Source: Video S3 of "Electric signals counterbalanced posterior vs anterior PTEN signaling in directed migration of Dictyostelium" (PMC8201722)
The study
The authors apply direct current electric fields to developed (starved, cAMP-pulsed) Dictyostelium cells of different genotypes, film their movement, and test what the phosphatase PTEN does in the response to the field.

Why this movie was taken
It is one of three migration movies: wild type (Video S1), pten-null (Video S2) and, here, pten-null cells re-expressing pten (the rescue strain). Top panel: transmitted-light view of the cells, without fluorescence; + (anode) is left, − (cathode) is right, and the white arrow points from + to −. Four cells are numbered in red, with red lines for their tracks. Bottom panel: a plot of cell tracks, all starting at the origin, with black markers for current positions; axes are in unspecified units. The matching figure uses 10 V/cm and 15 min tracks; the methods give 20 s per frame. No clock or scale bar is printed, so the exact timing of this file is unsure.

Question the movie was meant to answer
How do pten-null cells with pten put back move in an electric field, in what direction if any, and how uniformly from cell to cell?

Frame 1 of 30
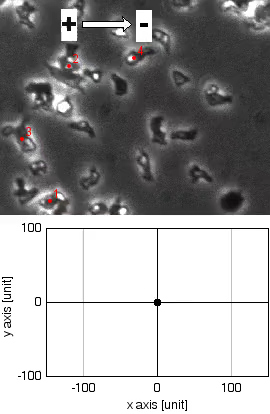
These are starved, cAMP-pulsed Dictyostelium amoebae, which crawl by pushing out actin-filled pseudopods at the front while myosin II contracts the rear. From other work, PI3K makes PIP3 at the leading membrane, and PTEN, enriched along the sides and back, converts it to PIP2, which helps confine protrusion to one front. Cells lacking PTEN accumulate PIP3 over more of the membrane and tend to make extra lateral pseudopods. Developed wild-type cells typically crawl toward the cathode in a field. This rescue strain asks whether restoring PTEN brings directed migration back, which would tie the mutant's behaviour to the missing phosphatase.

The population is already motile-looking but shares no obvious axis: some cells are elongated, others compact or irregular with several projections, and their long axes point in different directions. Several cells touch or clump, including around cells 1, 2 and 3, probably through adhesion acquired during development, and contacts could deflect their paths. Transmitted light shows cell shape only, so PTEN and PIP3 distributions remain unseen. All tracks are still at the origin, so neither direction nor speed can be judged yet. Three of the four numbered cells start toward the anode side, leaving them more room to travel cathodally, and four are a small sample.

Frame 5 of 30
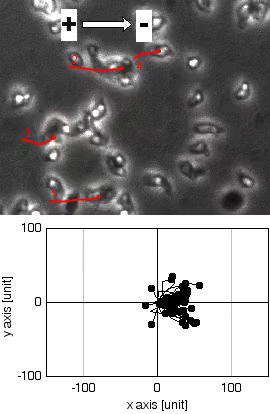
The rescued amoebae are now migrating mostly toward the cathode, so their crawling has gained a shared direction that their mixed starting orientations did not predict. Most track endpoints lie on the cathode side, and the bias is already present in the earliest displacements, but spread to either side is wide and about three cells have drifted anodally. A dark round body stays fixed, which argues against a shift of the image, and bulk flow is unlikely because neighbouring cells move at different speeds, change shape and in a few cases go the other way.

Speed and steering vary: cells 1 and 2 cover roughly twice the distance of cell 4 on fairly straight paths, while cell 3 veers sideways before turning back. Cell 2 advances while touching neighbours, and clumps form and break up, so contact does not abolish the response, though it may add scatter.

Probably the field favours cathode-facing pseudopods, with restored PTEN limiting PIP3 elsewhere. Shape alone cannot show this, and attributing the bias to PTEN needs the null movie.

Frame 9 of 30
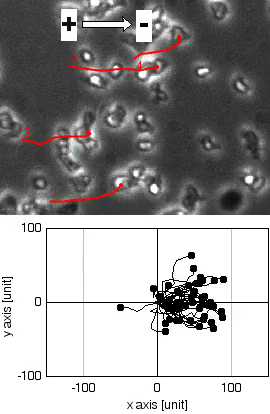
The rescued amoebae keep crawling toward the cathode, and two off-axis cells are now being steered into line. The leading cells have gone from about 57 to 90 units cathodally. One cell that started anodally has curved round to the cathode side, and the cell that strayed furthest sideways is bending the same way. These curved paths suggest that the field keeps biasing where pseudopods form or survive, so that polarised cells turn gradually.

The response is still uneven. One cell persists anodally, to about −50, and another hovers near its start. Residual polarity, neighbour contacts or variable PTEN re-expression could each explain this, but the movie cannot separate them.

Speed is not a fixed trait of each cell. Cell 1 slows to about half its earlier pace as it veers among neighbours, and cell 2 slows less. Cell 3 surges along a straight course for two steps, then slows and almost stops with a small sideways jog as it meets other cells. Cell 4 also slows, and its last step is almost purely sideways. Directional bias therefore persists despite fluctuating speed.

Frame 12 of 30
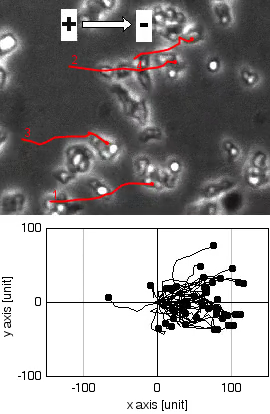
The rescued amoebae keep extending cathodally: the leading cells advance from about 90 to 116 units, and the cell that strayed furthest sideways now crawls mainly along the field. Steering still fails in places. The cell I described earlier as curving from the anode side to the cathode side has since doubled back to near zero, so that turn did not last. The persistent anodal cell reaches about −66, with shrinking steps and no reversal.

Speed recovers in some cells while it drops in others. Cell 1 straightens and accelerates within its cluster, cell 2 falls to about half its early pace, and cell 3 nearly stalls before a fast oblique step. Cell 4 resumes cathodal travel after its sideways jog. Such fluctuations fit a field that biases successive pseudopods rather than fixing one front.

Neighbours gather into tighter clumps near cells 1 and 4, and an elongated chain forms obliquely to the field below cell 2. Adhesion or cAMP signalling between cells could therefore compete with the field, though neither is measured here.

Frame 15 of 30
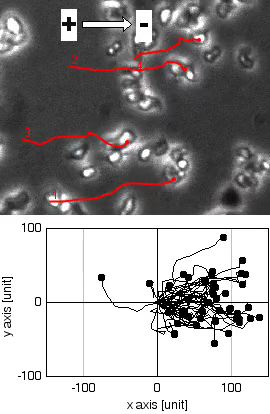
The rescued amoebae are sustaining cathodal migration, the foremost advancing from about 116 to 138 units. That is close to their recent pace but roughly half their initial one.

The outliers show how loosely the field steers. The persistent anodal cell has turned almost square to the field, gaining about 26 units sideways but only 9 anodally, so its anodal run is weakening without yet reversing. The cell that doubled back now appears to move cathodally again. However, the cell furthest off-axis has resumed an oblique course, so its alignment was temporary, and another has jumped sideways with no cathodal gain. This fits new pseudopods competing under a modest bias, rather than a fixed compass.

Cell 3 now advances fairly steadily, cell 1 slows after one fast step, and cells 2 and 4 creep. The oblique chain below cell 2 compacts and regroups, while cell 4's clump loosens. Contacts are therefore transient and probably add drag or scatter, but slow cell 2 shows no simple link to crowding.

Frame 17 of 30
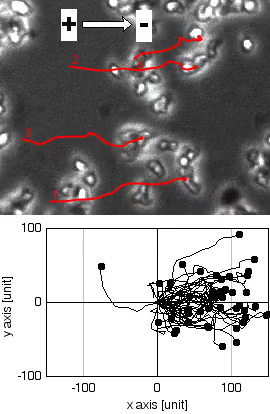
The field bias is now reaching several of the stragglers. The persistent anodal cell has stopped gaining ground anodally, staying near −75 while it crawls about 15 units sideways. A cell about 10 units anodal of its start has reversed and crossed to the cathode side, leaving one clear anodal outlier. The cell furthest off-axis and the one that had jumped sideways also gain mainly cathodally, consistent with repeated reselection of pseudopods rather than a single early decision. Correction is not universal: a slow cell appears to slip back from about 15 units to near zero, and another starts to crawl sideways while losing a little cathodal ground.

The leader advances only from about 138 to 148. Cell 3 moves fastest of the numbered four, cell 1 keeps going, and cell 2 recovers after creeping, even as an elongated chain of neighbours forms beside it. Cell 4 nearly stalls near the same group. Contact therefore does not by itself dictate speed; fluctuating polarity or traction probably contributes, but neither is visible here.

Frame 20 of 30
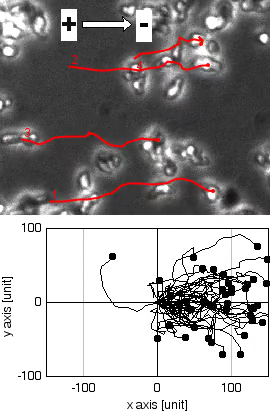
The field bias has now turned the last clear anodal cell: it curves from about −76 back to −60 units, although its steps shrink as it turns. Its wide, gradual arc suggests that the cell kept its polarity and was steered by successive pseudopods rather than forming a new front at its rear. The cell furthest off-axis likewise bends cathodally and back toward the midline.

Steering remains noisy. One cell swings sideways and then abruptly back, while another crawls about 20 units across the field with no cathodal gain. The foremost track has left the plotted range, so the lead can no longer be measured.

Cell 1 separates from its neighbours in a fast step, then slows near the stationary dark body. Cell 3 advances but decelerates, cell 2 gains modestly, and cell 4 is essentially stalled among neighbours. The chain along cell 2's earlier path splits within a few frames, so adhesion still looks reversible and probably hinders cells without setting their direction.

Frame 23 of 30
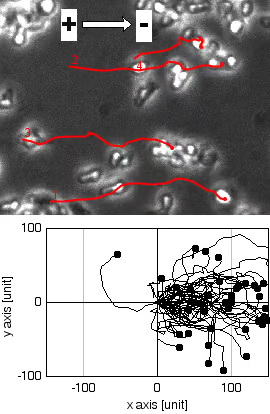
The field still holds most of the population cathodal, but it does not keep every aligned cell on course: at least five cells that had already gained about 60-90 units cathodally now crawl almost square to the field. The largest excursions reach 20-28 units sideways with almost no forward progress, and they diverge to both sides, so a common drift cannot explain them. Probably lateral pseudopods still win often enough to turn a cell, even after a long cathodal run. In contrast, a cell that had made no net cathodal progress now gains about 30 units. The anodal cell keeps returning, but only from about −60 to −54.

Cell 1 speeds up obliquely and crawls onto the fixed dark body, whose remaining rim stays in place until the cell's bright outline covers it, so the cell is probably just overlying it. Cell 2 surges then slows, and cell 4 barely shifts sideways. Cell 3 advances steadily into a group that has lengthened along the field, where contact and guidance may act together.

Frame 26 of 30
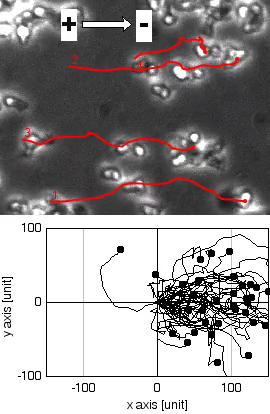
The field is now limiting several of the sideways excursions, so in these cells correction looks delayed rather than lost. One cell far off-axis bends cathodally, gaining about 13 units, and two others head back toward the midline, though with little forward gain. Another keeps going sideways and leaves the plot, while one cell near its start and another about 30 units cathodal slip back by about 8-10 units. The returning anodal cell almost stalls near −50. Leading cells have also left the plotted range, so those still visible underrepresent the best responders.

Cell 1 straightens along the field and speeds up slightly, consistent with one dominant front, and as it moves on the dark body reappears behind it in its old place. Cells 2 and 3 decelerate, and cell 4 still hardly moves. Cell 3's group gathers from a file into a more compact, ring-like cluster as it slows, so adhesion probably adds drag, although contact did not prevent its earlier advance. Whether restored PTEN suppresses the competing pseudopods remains unseen.

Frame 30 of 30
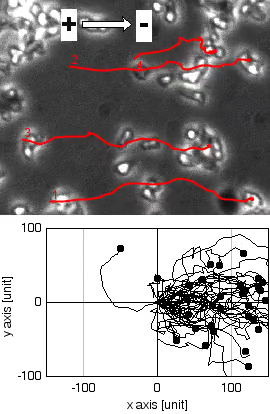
The rescued amoebae finish strongly biased toward the cathode: only one cell remains clearly anodal, stalled near −50 units, and another stays near zero. Delayed steering continues. A cell that had travelled almost square to the field now gains about 40 units cathodally, and one high off-axis advances and then bends toward the midline. Another far-off-axis cell instead hooks slightly back, so correction remains probabilistic, as expected if the field only biases competing pseudopods.

Crawling is slow among the numbered cells. Cell 1 creeps on the cathode side of the dark body it has crossed. Cell 2 pulls clear of its neighbours, cell 3 advances inside its ring-like cluster, and cell 4 moves mainly in one early step. Cells 1–3 end with similar displacements, and cell 4 with under half.

The large clump toward the anode, already present earlier, grows further through arrivals, adhesion or both. Restored PTEN is thus compatible with robust but uneven cathodal migration; its necessity requires the null comparison.

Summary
Starved Dictyostelium amoebae crawl by repeatedly pushing out actin-rich pseudopods and contracting the rear. From other work, PTEN helps confine PIP3 to the leading membrane, and cells without it fail to suppress side pseudopods and turn more [PMC4172592]. Here the rescued cells begin with mixed orientations (frame 1), but by frame 5 most move toward the cathode, and the leaders reach about 90 units by frame 9. Steering is gradual and reversible: cells curve into line, wander sideways and are often re-aligned later. The one strongly anodal cell stops losing ground by frame 17, at about −75 units, and returns to about −50 by frames 25–30. At least five cells turn almost square to the field around frame 23, and several re-align by frame 30. Cells meet, form clumps and separate throughout, usually without losing the cathodal bias. The field therefore appears to bias successive pseudopods, although the molecules are unseen. If the file spans the 15 min tracks, each frame is about 30 s and frame 9 is near 4 min; at the 20 s interval in the methods the whole file would last about 10 min. No clock decides between them.

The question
Pten-null cells with pten restored migrate toward the cathode, strongly as a population but unevenly from cell to cell. The bias is present by frame 5 and maintained to frame 30: from frame 5 about 95% or more of the visible track ends lie on the cathode side, and the mean cosine of the visible displacements to the field stays near 0.85. At the end one cell remains clearly anodal and another sits near zero. All four numbered cells end cathodal, cells 1–3 at similar distances and cell 4 at under half of that. Uniformity is answered partly, because sideways excursions are common (frames 20–26) and the fastest cells leave the plot from about frame 18. In the companion null movie (Video S2) the tracks spread in all directions around the origin, with about half the ends cathodal and a mean cosine of about 0–0.2. In the wild-type movie (Video S1) nearly all ends are cathodal and the mean cosine is about 0.93 late on. The rescue therefore resembles wild type far more than null, with somewhat more sideways scatter. This supports PTEN as the cause of the defect, but these are single movies, and expression level and repeat experiments are not shown here.

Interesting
1. The cells slow down. Cells 1 and 2 cover about a third of their early distance per frame in frames 23–30, and the leaders' pace has already halved by frame 15. More bright, rounded bodies appear from about frame 15. The tracked wild-type cells also slow late, and those cells brighten, whereas the tracked null cells do neither. Elsewhere wild-type speed in a field rises within 10 min and then holds [PMC6679393], so the slowing is unexpected. Cells may be losing traction or polarity, or aggregating; the slowing is fairly certain, its cause is not, and focus or crowding could explain the brightness. Test: track no-field controls and sparse fresh cells, and image substrate contact by interference reflection.

2. The anodal cell returns by a wide arc (frames 17–23), which suggests turning with its polarity kept rather than forming a front at its rear. In other work, polarised cells make U-turns after field reversal while less polarised ones build a new front [PMC7500600]. The path is clear, but it is one cell and its front is not seen. Test: reverse the field while imaging PIP3 and PTEN reporters, and score U-turns against new fronts.

3. Cells form transient groups, one lengthened along the field (frame 23), and a large clump toward the anode builds from about frame 13 to frame 30. Adhesion or cAMP relay may compete or cooperate with the field; I am moderately sure of the clumping and unsure of its mechanism. Test: lower the density, block adhesion or use cells defective in cAMP production.

